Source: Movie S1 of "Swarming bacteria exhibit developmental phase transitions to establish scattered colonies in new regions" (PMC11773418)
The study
The authors grow Capnocytophaga ochracea, a rod-shaped bacterium of the human mouth that glides on surfaces using the type 9 secretion system, on agar plates without oxygen. They film the plates for days, measure local motion by particle image velocimetry and compare it with an agent-based simulation.

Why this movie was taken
It is the first of three example timelapses on 1% agar and the raw recording behind the velocity analysis. Wild-type strain ATCC 27872 was spotted as a 5 µl drop on Trypticase Soy agar with yeast extract and hemin, without blood, and kept at 37°C in a humidified anaerobic box fixed to a stereoscope. Single greyscale panel, no fluorescent marker; the authors use pixel intensity as a measure of cell density. Illumination is uneven across the field. One image every 5 min; the printed clock runs from 24 to 55 h, taken as hours after inoculation. No scale bar is visible in the frames supplied.

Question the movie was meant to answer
How do the bacterial spot and the agar surface around it change over time, and where and how do the cells move?

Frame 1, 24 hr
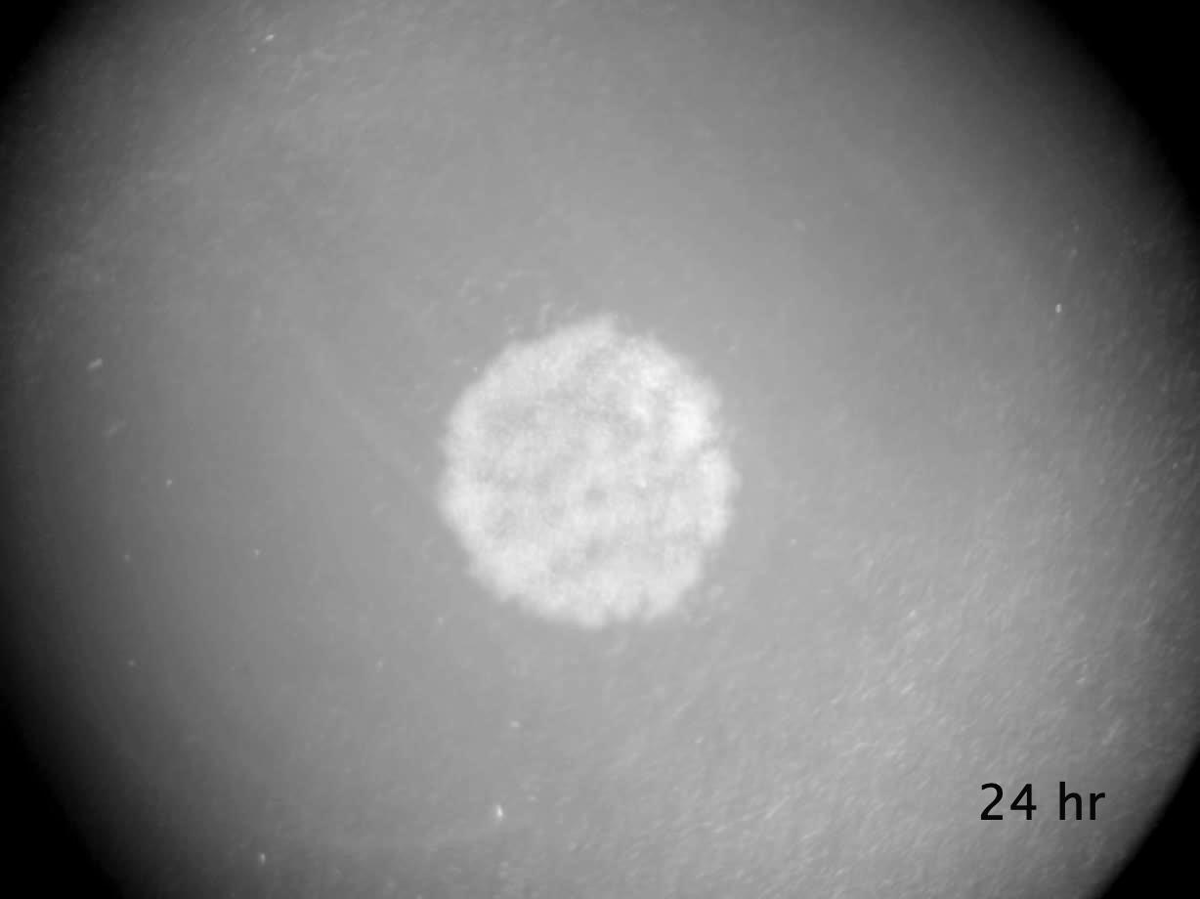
The system is a dense population of *Capnocytophaga ochracea*, a fermentative rod from the human mouth, sitting on moist nutrient agar without oxygen. Each cell lacks flagella and glides. In related gliders such as *Flavobacterium*, a rotary motor in the cell envelope, driven by the proton gradient, carries adhesins exported by the type 9 secretion system along the cell surface; an adhesin gripping the substrate pushes the cell forward (PMC9127263). Crowded gliders also push, align with and adhere to one another, so growth and motility together can spread or reorganise the population. The film asks where that collective motion arises and what it does to the spot and the surrounding agar.

At 24 h most visible cells form one compact, roughly circular colony, probably still close to the footprint of the inoculated drop. Its patchy brightness suggests that cells are unevenly packed, with some of the densest regions near the rim, although uneven lighting limits that comparison. The margin is finely ragged, with short bumps and notches, which could mark small groups starting to push outward or simply irregular growth and drying of the drop. Small, faint clumps and short arcs already lie just beyond the rim, several of them separate from it, so some cells are outside the dense spot. No dense film is evident farther out, but a sparse layer could go undetected here. A single frame cannot show whether cells are moving.

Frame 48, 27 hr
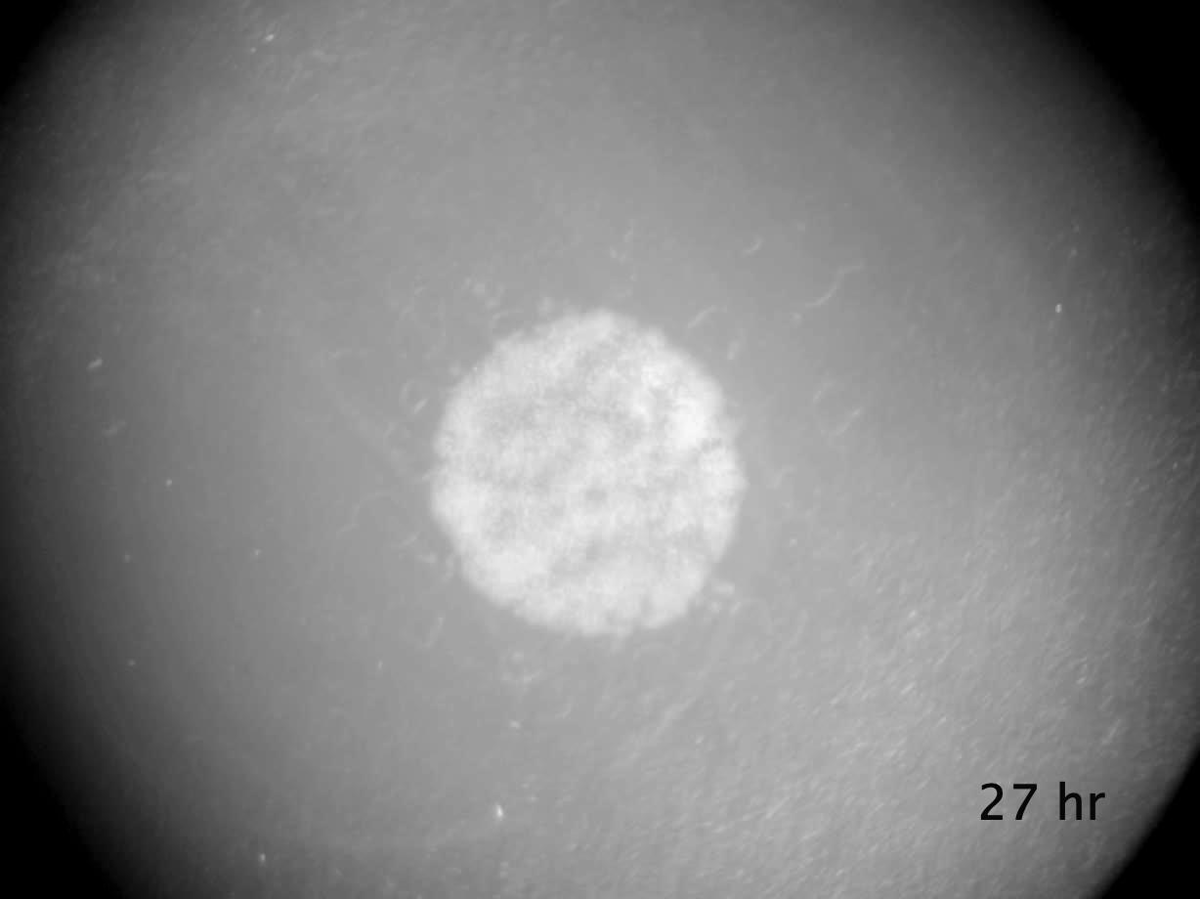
The colony is creeping outward while cells gather into visible groups on the agar beyond it. The dense spot widens by only about 5% in nearly four hours, and its rim becomes rounder as many of the small notches fill in. Inside, the dense and thin patches slide outward, most near the rim and not at all in the centre, with almost no sideways or rotating component. The packed cells are therefore being displaced radially rather than remixed. Growth pressing cells outward fits this, with or without gliding at the edge.

The stronger change is outside: faint threads and small arcs build up gradually around the colony, several of them separate from its rim and one long and wavy. They lie within a very faint brightening that surrounds the colony and ends at an edge roughly half a colony diameter beyond the rim. This supports the earlier suspicion of a sparse layer of cells, although fluid spreading over the agar could also brighten it. Probably gliders within the layer are dividing, meeting and aligning until their groups scatter enough light to show. Their curved shapes suggest curved paths, but growth along existing tracks or in surface grooves could look similar.

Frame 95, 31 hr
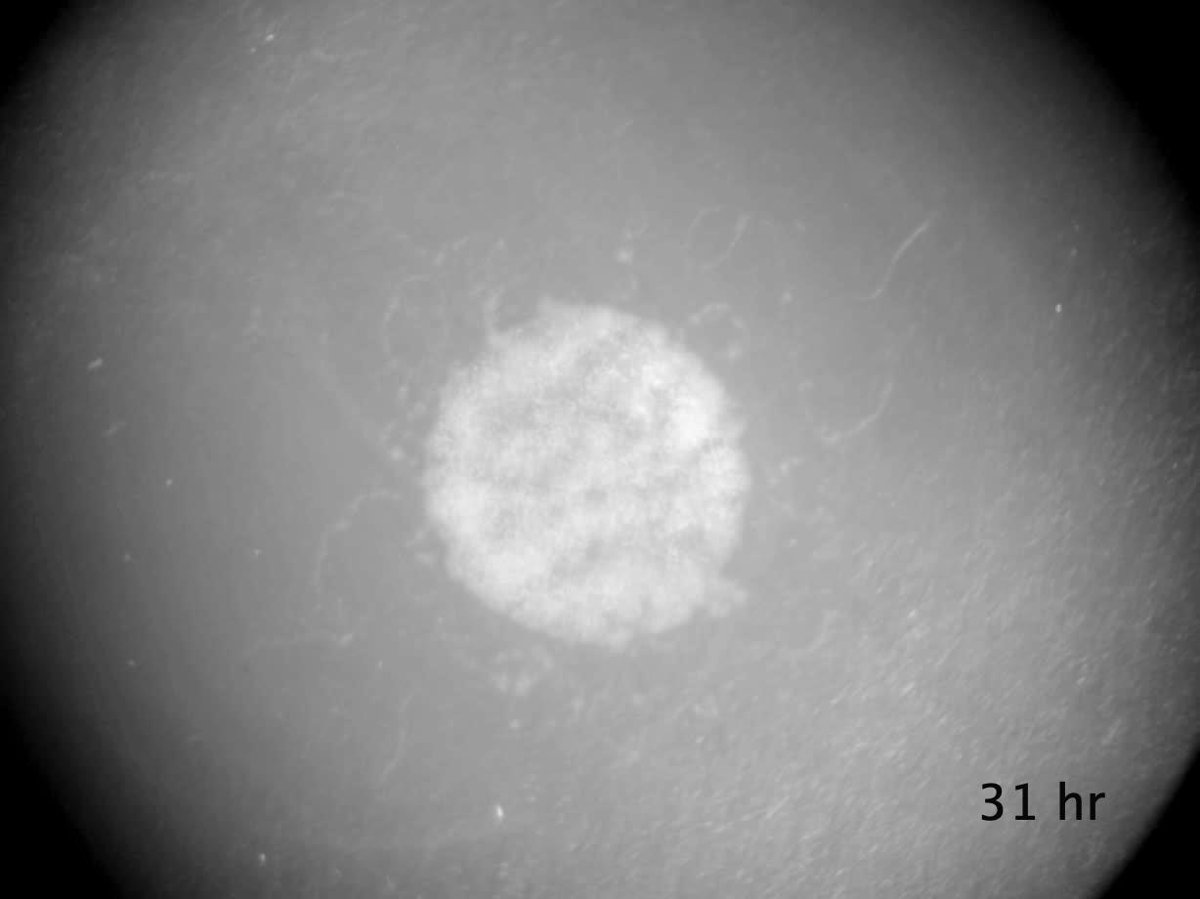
The cell groups outside the colony are travelling as well as growing. The long wavy thread shifts gradually away from the colony by about a quarter of the colony's diameter in four hours, leaving its old position nearly bare, while fixed marks on the agar stay put. This weakens my earlier alternative of growth along existing tracks or grooves. Aligned gliders are probably moving together, although a band of high density passing through the sparser layer could look the same. The edge of that faint layer advances too, to about 0.7 of a colony diameter beyond the rim, and the wavy thread's tip lies at this edge. The most mobile cells therefore seem to be those at or near an expanding front.

Other groups lengthen into thin arcs and partial loops on most sides, which strengthens the case for curved paths; the frames do not resolve how individual cells steer.

The colony widens more slowly, by about 3%. Its internal patches persist, and their outward sliding has weakened and retreated toward the rim. At one point on the rim, small outlying clumps thicken and join the margin as a lobe, so spread there combines advance of the edge with merging of nearby groups.

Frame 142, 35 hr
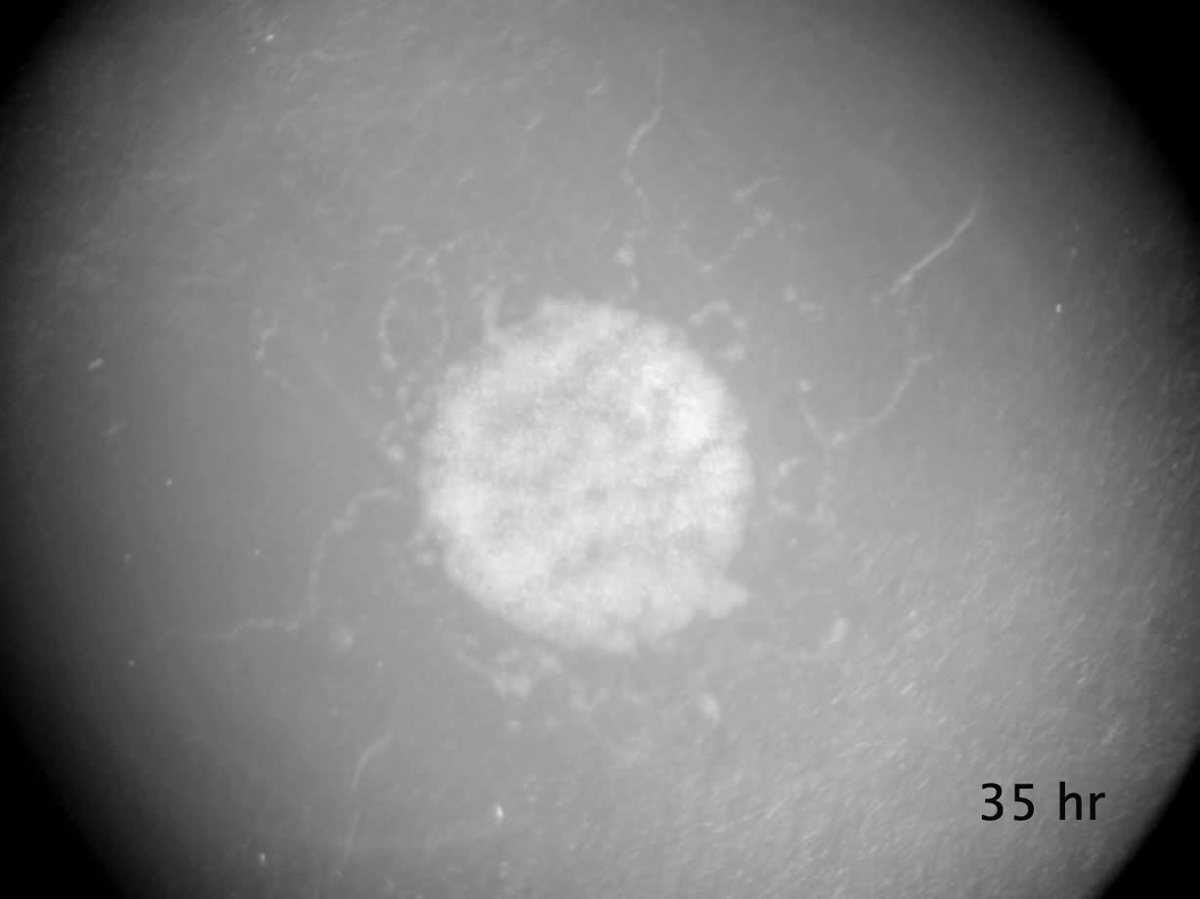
The cell groups outside the colony are extending into longer, denser streams, mostly pointing away from it. The long wavy group keeps travelling outward, by about an eighth of the colony's diameter, roughly half its earlier rate. Other groups behave differently: beside the colony, an arc keeps its inner end in place while its outer end advances, and a group on another side becomes a nearly continuous branching line. A new wavy stream gradually appears well out from the rim. Probably cells glide along and out of these streams while division adds more, so my earlier doubt about growth along established tracks applies less evenly: some groups move bodily, others lengthen from a fixed base.

Nearer the rim, some arcs break up into beads and clumps while one curves into a near-complete ring, perhaps because cells there circle or jam and then multiply in place.

The colony itself hardly widens, and its internal pattern persists. Large-scale spread therefore comes mainly from cells already outside it.

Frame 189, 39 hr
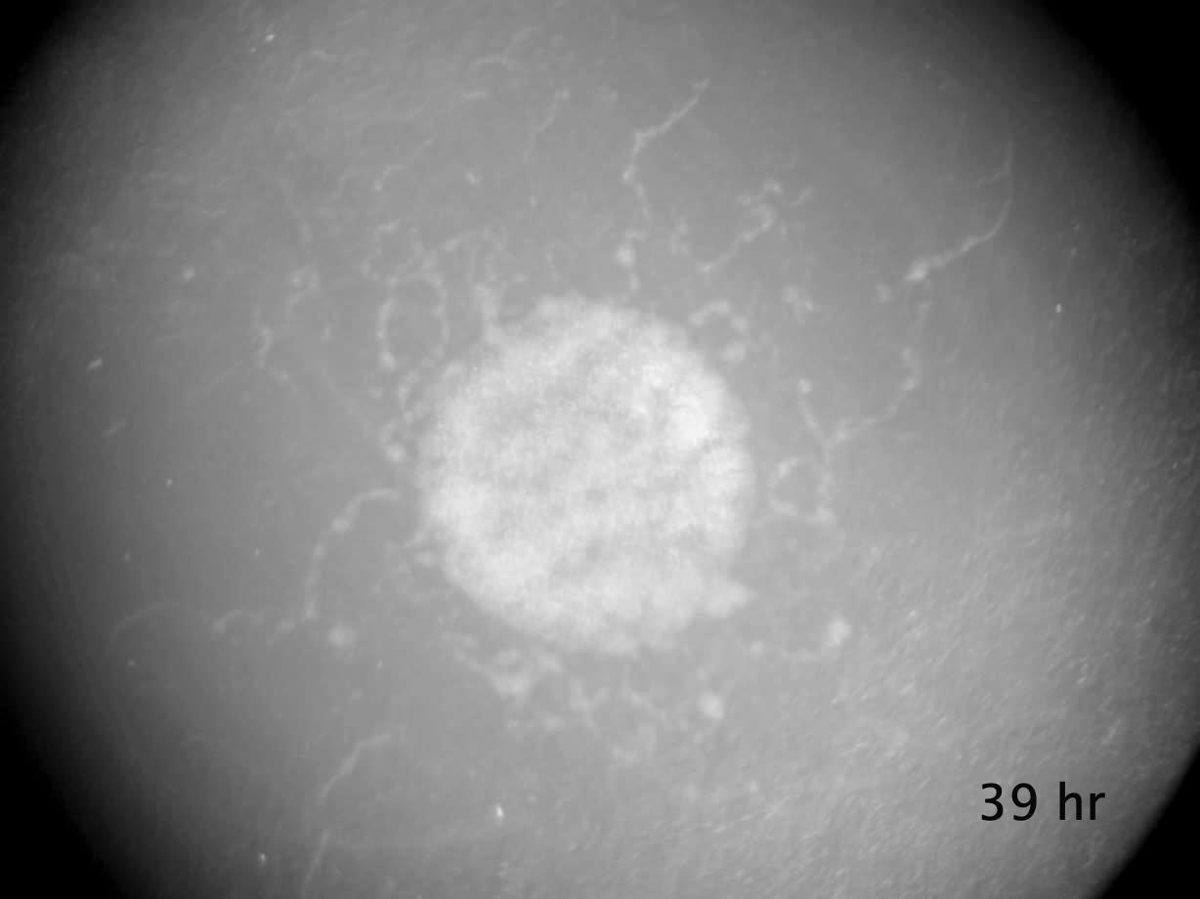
The cell streams are now dividing into mobile outer parts and nearly fixed inner parts. Above the colony, the stream keeps its inner clump while its outer section gradually swings sideways. The stream farther out to one side shifts outward by roughly a tenth of the colony's diameter, bends, and gathers a dense clump at its inner end. On the opposite side, the rooted arc sends its faint tip farther out into an arch while the stretch behind it breaks into beads. Sideways sweeping suggests that cells do more than file along an existing line; gliders on curved paths could carry a whole band across, though the frames do not resolve individual cells.

Nearer the rim, loops and clumps thicken in place, including a loop that is now almost closed, probably because crowded cells multiply or get trapped there. New faint streams appear beyond them, fitting a sparse layer still condensing. The colony's outline and internal pattern scarcely change, so it still contributes little visible spread.

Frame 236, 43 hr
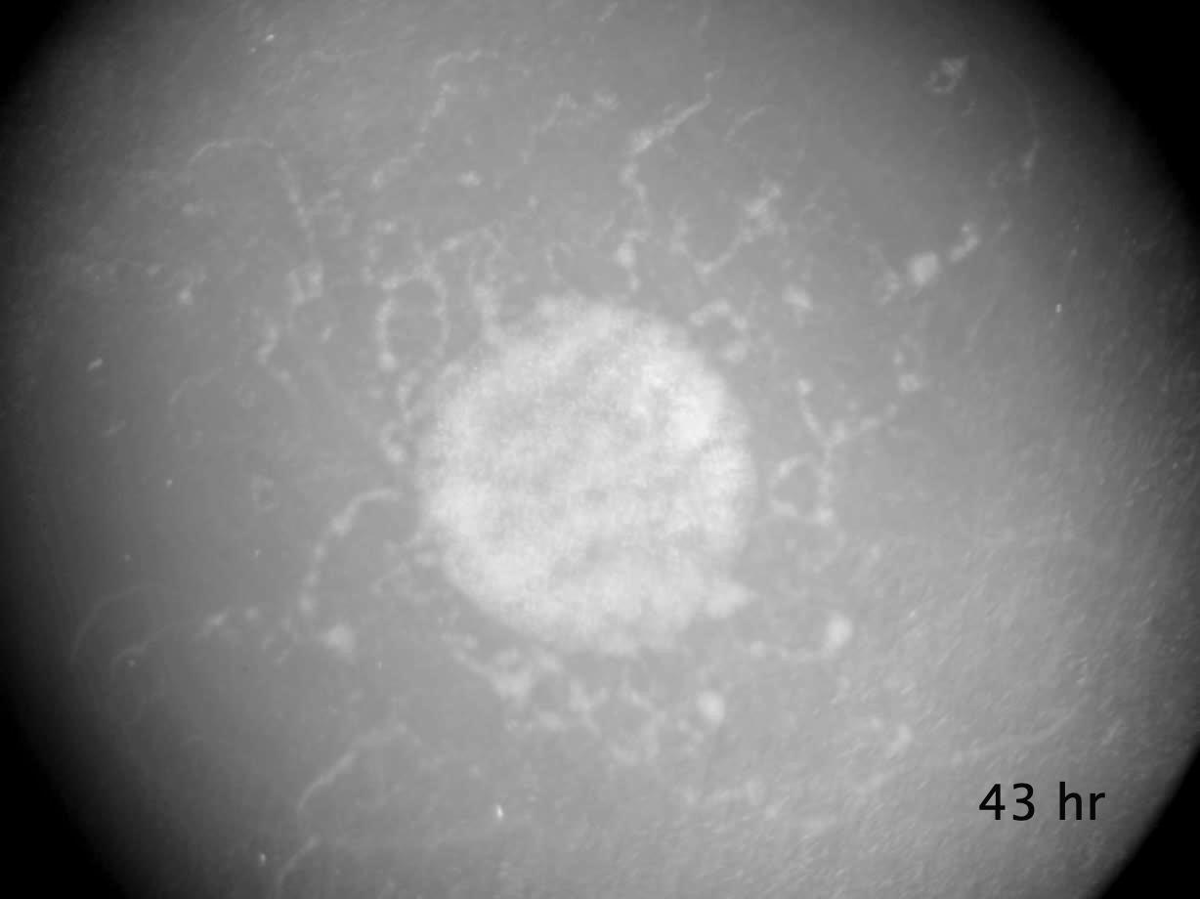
Visible cell movement is shifting farther out, while older streams turn into fixed clumps. The long wavy stream breaks into separate clumps as its inner clump thickens in place, and the nearly continuous branching line beside the colony also develops gaps. Probably mobile cells leave or gather into knots, where crowding and division hold biomass, though thinning below visibility would also open gaps. Loops near the rim hold their positions, which says that the structures are static, not that the cells inside them are.

Farther out, a faint arch gradually becomes a long stream, and the rooted arc's outer tip moves on as another faint arch. Two small rings also emerge, by different routes. One thickens gradually near the colony on nearly bare agar, with no visible stream joined to it, which supports local condensation of a sparse layer. The other forms from short separate bands far from the colony; a faint arch from the travelling stream then curves round to meet it, and one side has already filled into a dense clump. Streams may therefore feed some rings. Gliders circling on curved paths could make both, but rotation is not resolved. The colony's outline and internal pattern stay essentially unchanged.

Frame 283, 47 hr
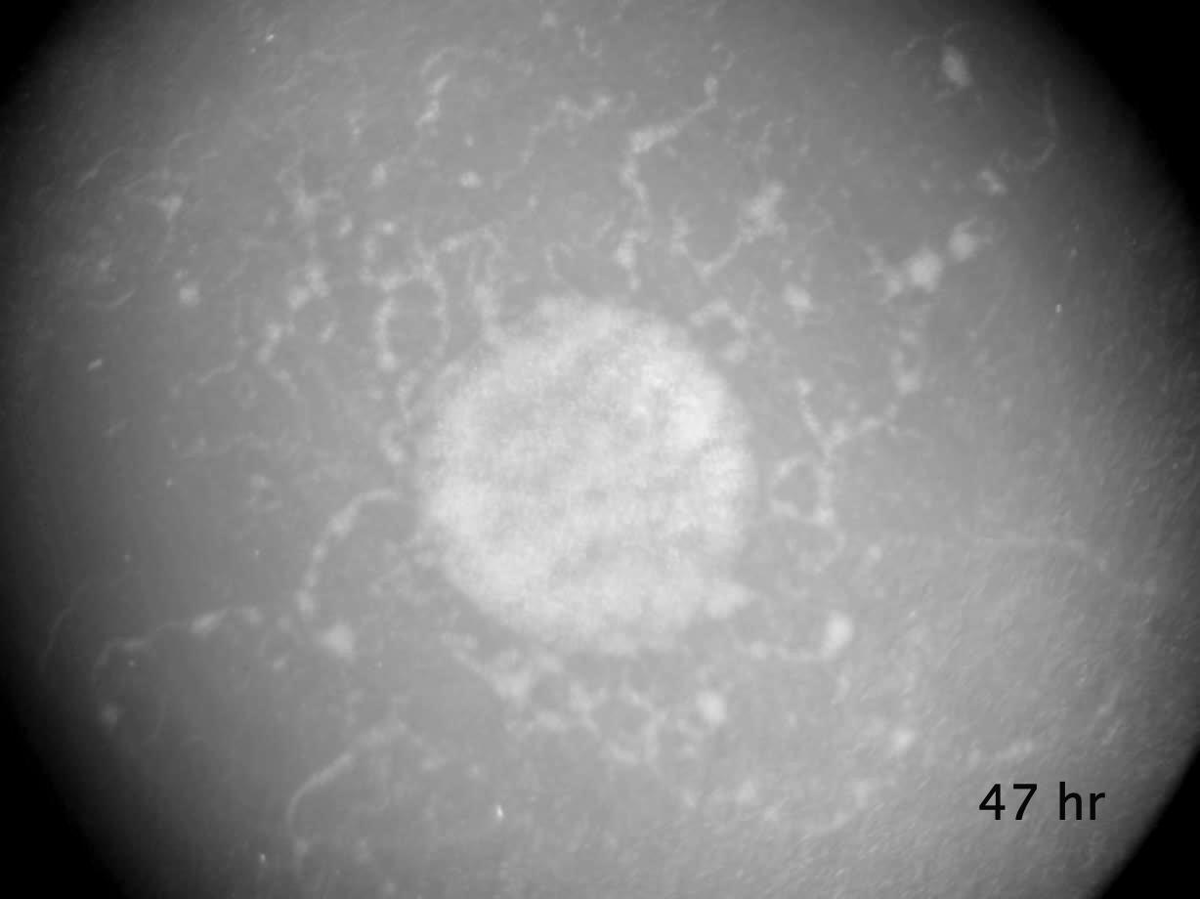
The cells keep turning from moving streams into stationary clumps, and the zone where this happens is spreading outward. The faint arch that had become a long stream gradually loses its continuous line, leaving compact clumps near its former path. The two small rings diverge: the farther one loses its open centre and becomes a dense clump, whereas the nearer one thickens mainly on one side and keeps a small opening. Circling gliders may be drawn inward or lose speed as they crowd, while division fills the middle; growth alone could also close a ring, and cells arriving along the arch could explain why the farther one filled faster. So a closed loop can be a passing stage, but it need not close quickly, and the loops beside the colony have stayed open for hours.

Movement persists at the periphery. The rooted arc's outermost arch moves outward by less than a tenth of the colony's diameter, and a stream beyond the paired clumps curves farther out, with a fresh clump behind it. On a different side, a faint stream lengthens outward. This fits mobile cells advancing while others settle behind them, though exchange between the two is unresolved. The colony stays essentially unchanged.

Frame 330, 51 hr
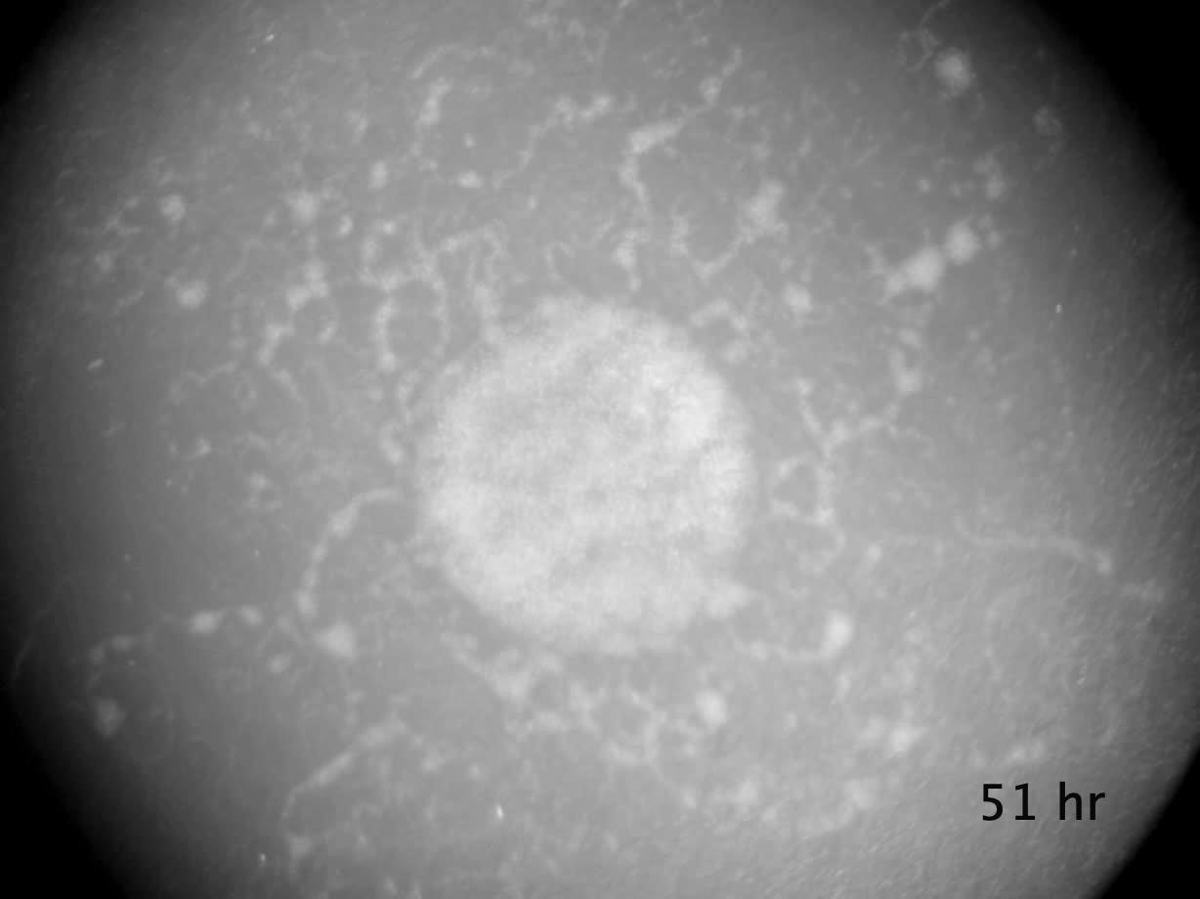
The cells are repeating the stream-to-clump change at the periphery while the quiet zone behind it widens. Visible rearrangement has nearly ceased out to about half a colony diameter beyond the rim and continues mainly farther out. The curved stream beyond the paired clumps fades along its length over these four hours and leaves compact clumps near its former path. The rooted arc's arch likewise breaks into beads, and an isolated clump beside it thickens. Its faintest outer arch has moved farther out again, toward the edge of the visible field. Probably some cells glide on while others collect, stall and divide behind them, although thinning below visibility could also empty the gaps.

The faint stream on a different side sharpens into a nearly continuous line with a dense outer tip, and a barely visible arc out beyond the colony's lobed side becomes clear. Beyond the branching line, a faint thread also condenses. Alignment and accumulation therefore still outpace dispersal there, so streams form at different times around the colony. Near the rim, the loops and clumps hold position, and the colony is essentially unchanged, though gliding inside these packed structures would not be resolved.

